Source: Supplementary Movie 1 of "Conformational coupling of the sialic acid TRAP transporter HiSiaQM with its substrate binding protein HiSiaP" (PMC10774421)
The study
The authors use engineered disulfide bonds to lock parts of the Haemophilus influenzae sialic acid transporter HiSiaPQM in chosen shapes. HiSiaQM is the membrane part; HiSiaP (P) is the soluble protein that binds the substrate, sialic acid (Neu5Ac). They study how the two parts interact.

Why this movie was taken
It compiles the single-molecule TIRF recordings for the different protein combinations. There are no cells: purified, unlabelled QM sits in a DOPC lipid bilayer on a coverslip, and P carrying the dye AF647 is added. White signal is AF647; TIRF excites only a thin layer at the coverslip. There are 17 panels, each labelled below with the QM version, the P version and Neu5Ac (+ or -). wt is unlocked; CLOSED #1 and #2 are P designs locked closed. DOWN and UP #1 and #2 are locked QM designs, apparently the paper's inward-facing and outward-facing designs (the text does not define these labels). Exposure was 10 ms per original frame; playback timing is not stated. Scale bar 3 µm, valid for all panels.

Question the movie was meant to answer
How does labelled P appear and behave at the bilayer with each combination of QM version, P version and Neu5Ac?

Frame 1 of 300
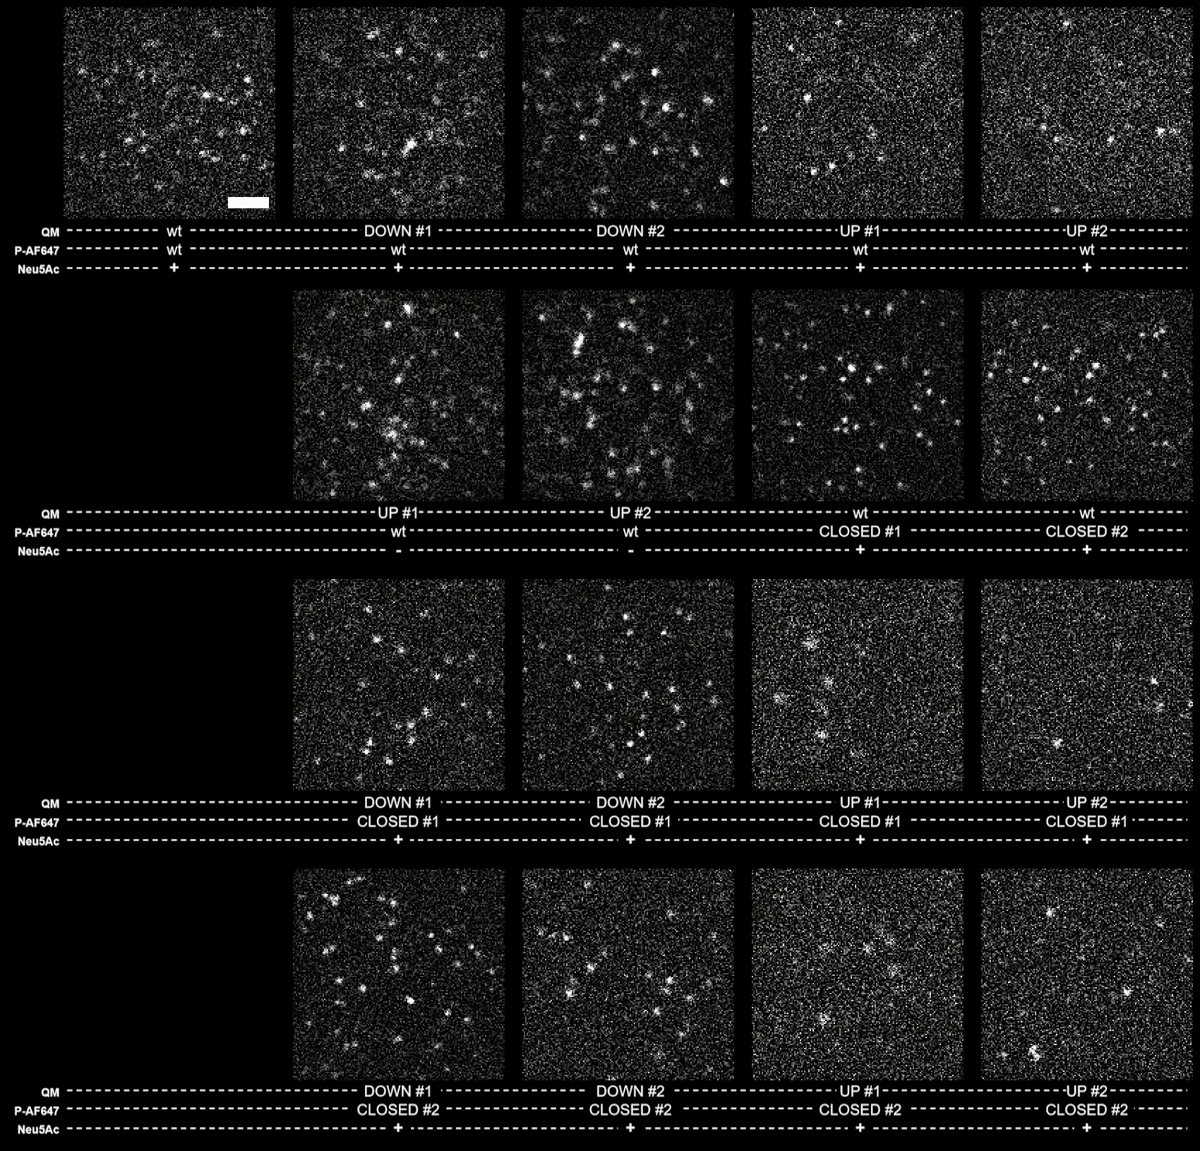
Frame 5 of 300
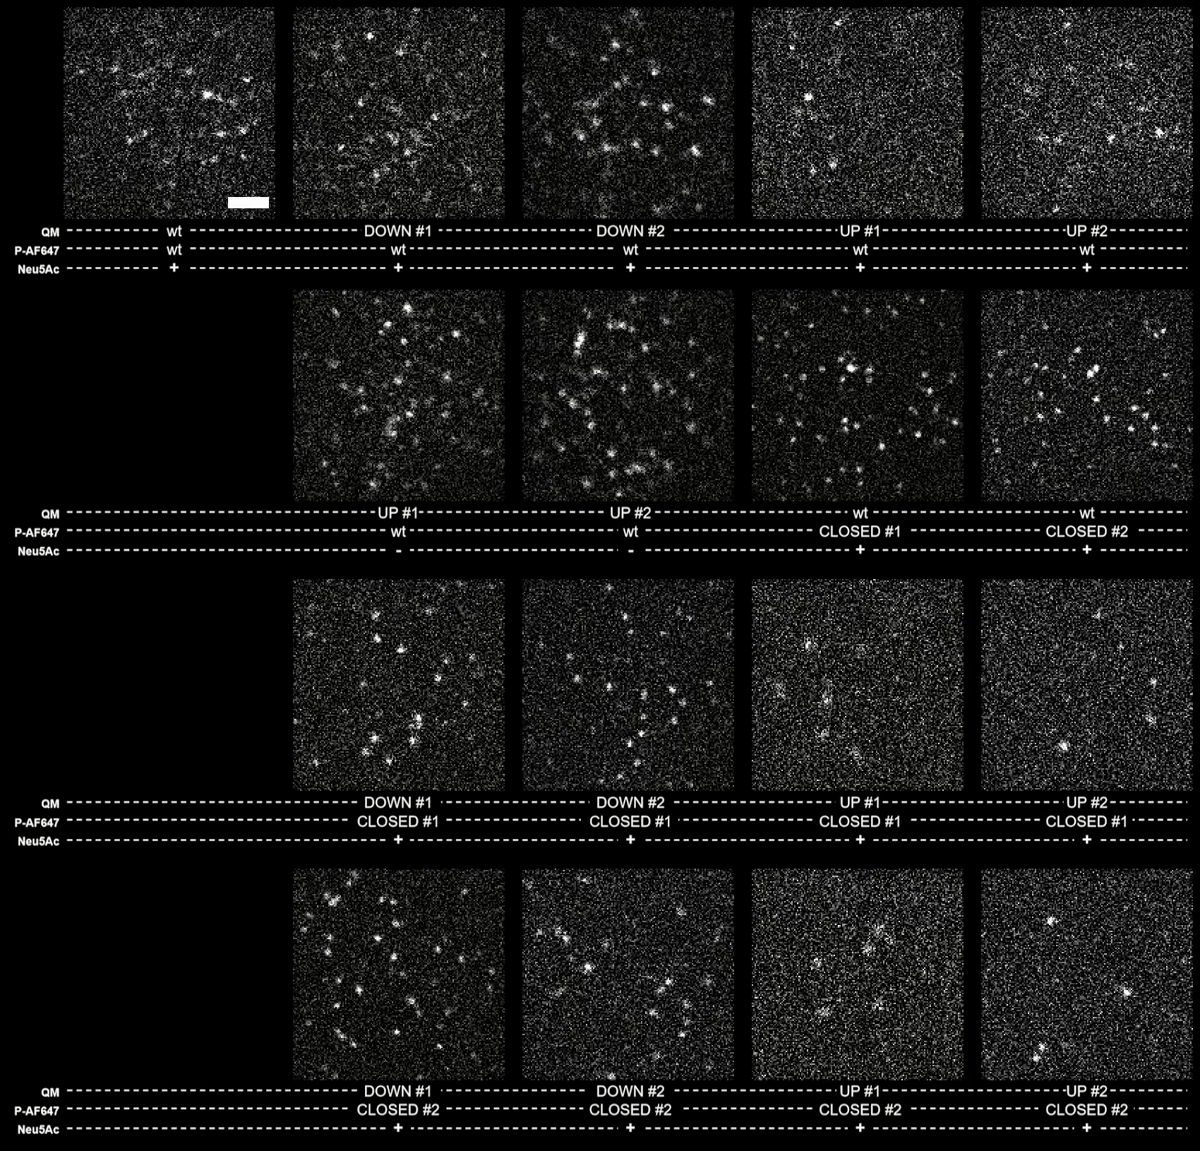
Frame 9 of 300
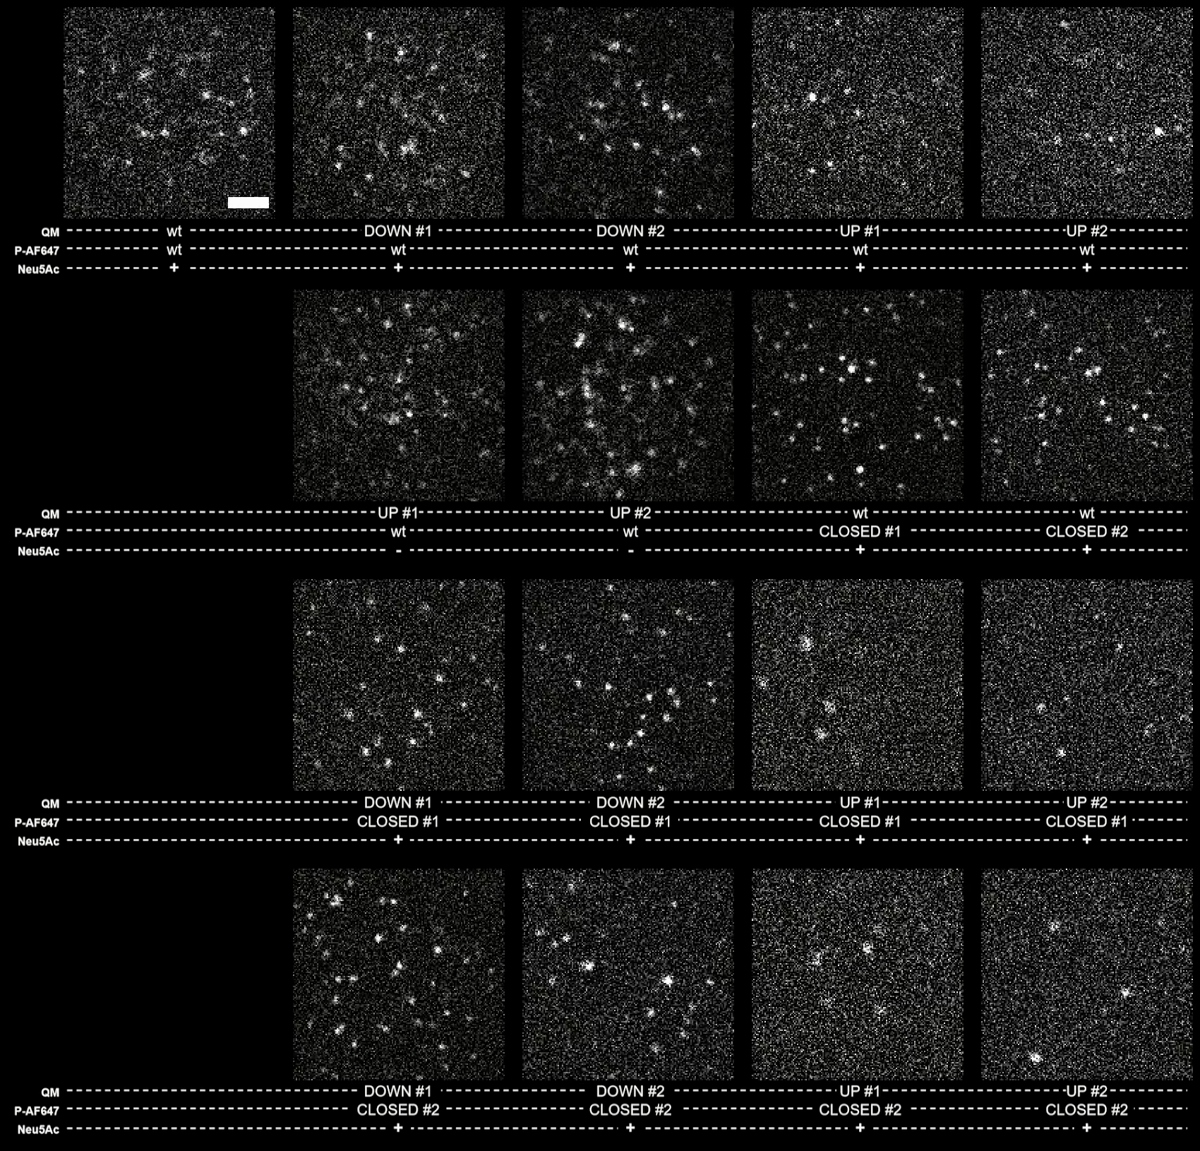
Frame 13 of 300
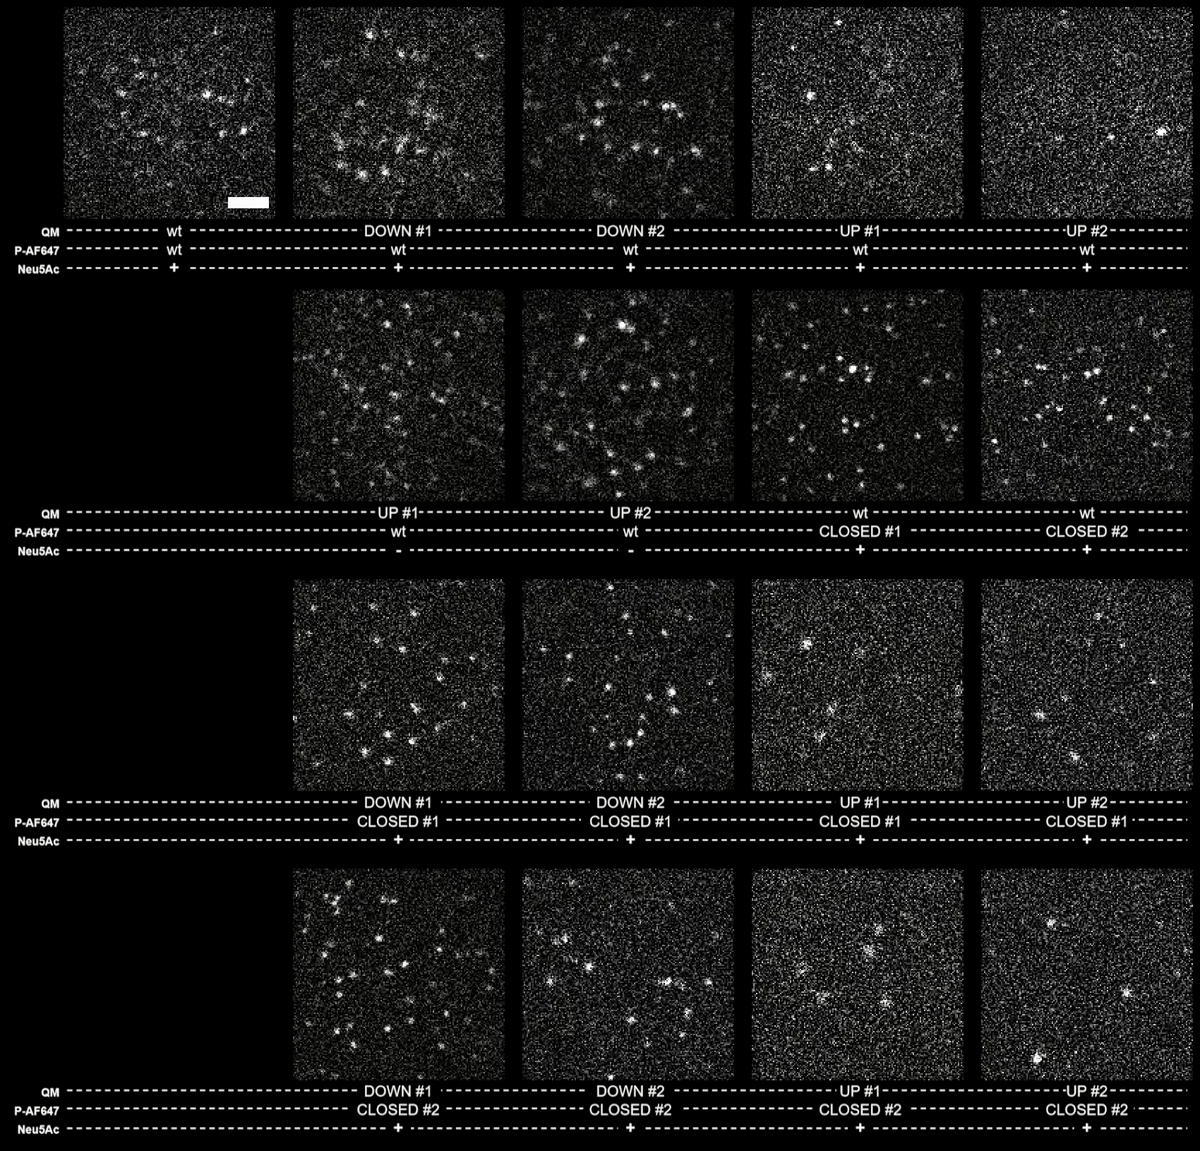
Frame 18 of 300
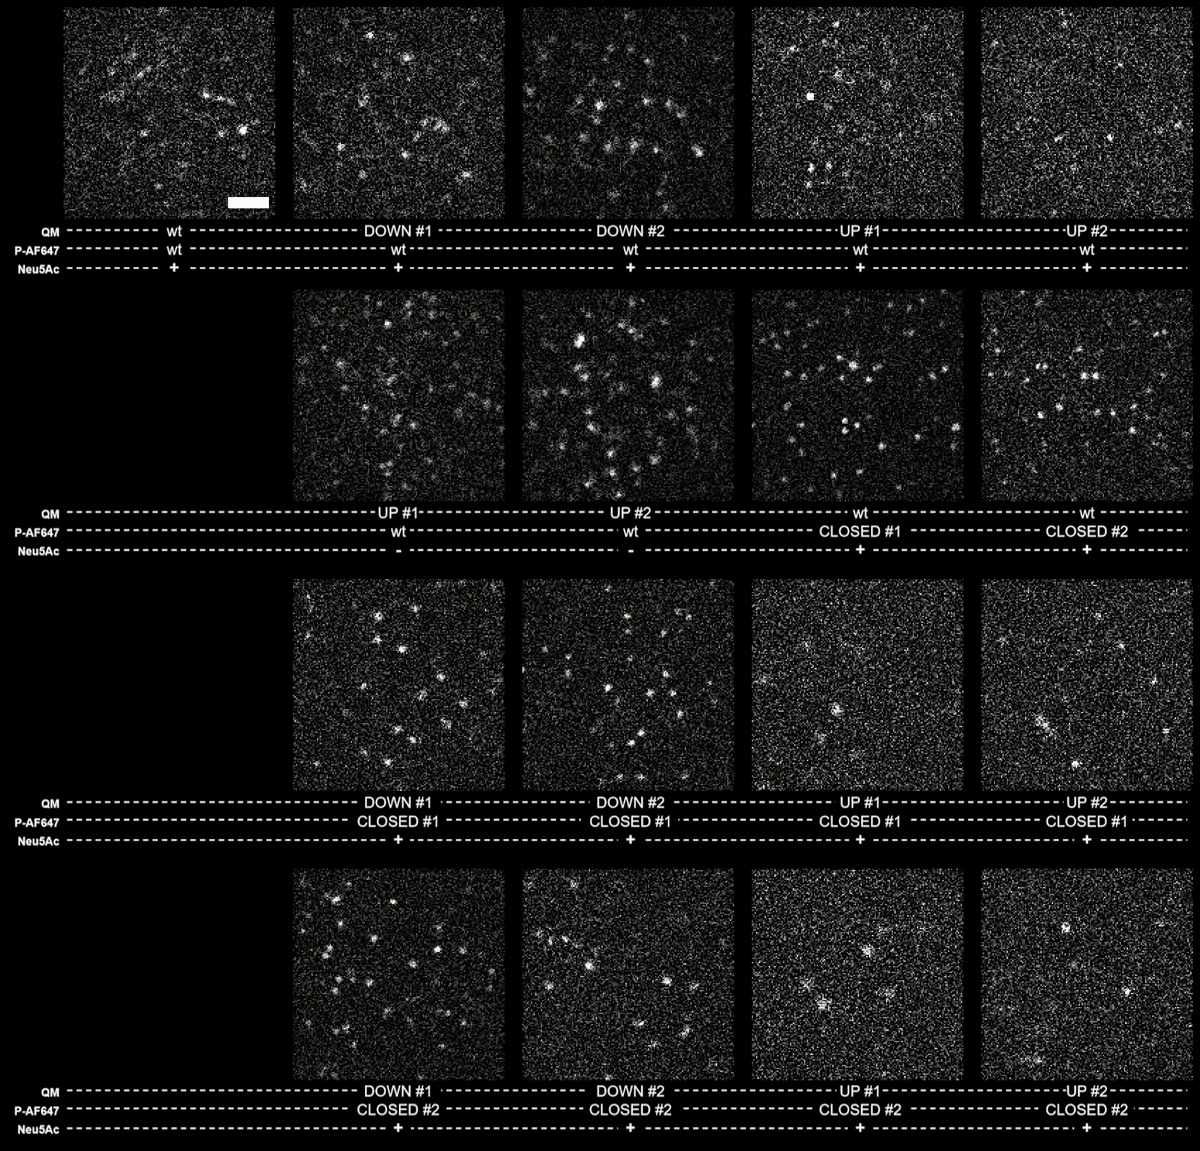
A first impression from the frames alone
Sugar-free P is far more abundant at UP QM than sugar-loaded P. Seen: in frames 1-5 wt P gives about 31-33 compact spots without Neu5Ac but about 9 with it, on both UP designs, and sugar-free panels stay busier later. Established: Neu5Ac closes P, and earlier work proposed that open P fits outward-open QM. Inference: an empty P may dock on outward-facing QM, so docking would not require cargo. This could help the empty P reset the pump or leave unproductive complexes occupying it. Differences in P concentration cannot be excluded.

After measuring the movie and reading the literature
Empty carrier protein prefers the outward-facing pump
In both pairs of clips compared, the sialic acid pump locked facing outward carries about three to five times more spots of its partner protein without sugar than with it, a preference the source paper already measures (at about two-fold) and explains.

The sialic acid TRAP transporter receives cargo from a soluble protein, P, which is open when empty and closes on Neu5Ac. The membrane part, QM, alternates between inward- and outward-facing shapes. The finding is that wild-type P is seen more often on outward-locked ('UP') QM without sugar than with it.

What the clips cannot test comes first. There is one clip per condition, no sugar-free P on inward-locked QM, and no QM-free bilayer. Neu5Ac was not titrated in one chamber.

Within those limits the observation holds in 2 of 2 UP designs. With noise-scaled thresholds, frames 1-5 gave 40 vs 12 spots (UP#1) and 38 vs 11 (UP#2); a stricter threshold gave 23 vs 7 and 28 vs 7. The sugar-free panel was ahead in 300 of 300 frames for both at two thresholds. Removing sites occupied for over 30% of frames left 14.3 vs 3.4 and 9.8 vs 2.2.

Some measurements temper this. The number of tracks depends on settings: for UP#1 the ratio of new tracks runs from 1.5 to over 30, and counting very short tracks at the loosest threshold makes it nearly equal. About half of the sugar-free UP#2 spots sit at persistent sites. Sugar-free UP panels also exceed the wild-type panel, which the paper plots as equal. The direction is secure; the fold-change is not.

Movie 2 supports a real interaction. Sugar-free P on UP#1 went from 34 spots to 78 after the locking oxidant and 16 after reduction. The 2022 paper from the same approach reports no unspecific P binding to empty bilayers.

The interpretation that empty P docks on outward-facing QM is supported and is the source paper's own conclusion. Figure 6 plots about 0.95 without and 0.43 with sugar for OFS#2, and about 0.42 for sugar-free P on IFS#1. Supplementary Fig. 9 shows the same pattern for the other designs. Results and Discussion state it, with three bilayers and 30 recordings each and one stated P dilution.

That docking does not require cargo was also known: sugar-free P binds unlocked QM at about half the rate, and this was linked to reverse transport in 2022. Whether empty P resets or blocks the pump is untested here; no transport is measured. That closure of P, rather than an added effect of Neu5Ac on QM, causes the drop is inferred.

The finding is real, correctly read and already reported. Nothing qualitative is left as new.

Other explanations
1. Unequal P amount or unrepresentative clip (0.05 as main cause). For: one clip per condition; clip ratio exceeds the plotted two-fold. Against: same stated dilution and volume; 3 bilayers x 30 recordings; both designs agree. Probably explains why the clips exceed two-fold.
2. Empty P sticks to bilayer or glass (0.02). For: persistent sites hold about half of UP#2 (-) spots. Against: contrast survives their removal; DTT reduces spots in Movie 2; low on IFS; empty-bilayer control in the 2022 paper.
3. Display scaling, threshold or noise (under 0.01). Against: same direction at all thresholds tried. For: near-equal total tracks for UP#1 at 5 sigma, where 1-2 frame detections dominate.
4. Bleaching (under 0.01). Against: gap in frames 1-5 and in last 50.
5. Neu5Ac acting on QM as well as on P (0.03 as main cause; contribution open). For: not separated by wt P panels. Against: CLOSED P also avoids UP QM, but those panels are + Neu5Ac too, so this is weak.

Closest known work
PMC10774421 (source, opened): same proteins, comparison and conclusion, with replicates; nothing qualitative is left as new.
PMC9352664 (2022, opened at passages): same assay with unlocked QM; sugar-free P binds about 50% less than loaded P, the opposite sign to outward-locked QM; states P does not bind empty bilayers; proposes open P fits the outward model and links apo P docking to reverse transport. Lacks locked QM.
PMC10942642 (2024, opened at passages): micromolar SiaP-SiaQM affinity with Neu5Ac; no outward-locked QM in the passages read.
PMC11550005, PMC11585616, PMC9971032: search abstracts only, not opened.

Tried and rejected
Memory failure in a check, rerun as a check. Rejected as causes: duplicate frames and saturation, noise false positives, threshold, persistent stuck sites (contrast survives removal), early-frame effect. Withdrawn: my statement that new tracks differ 6- to 14-fold and that the excess is mostly non-stuck in both designs; a check shows the first depends on settings and the second fails for UP#2, where about half sits at persistent sites. Corrected: an empty-bilayer control for P does exist, in the 2022 paper. Dwell times not pursued.

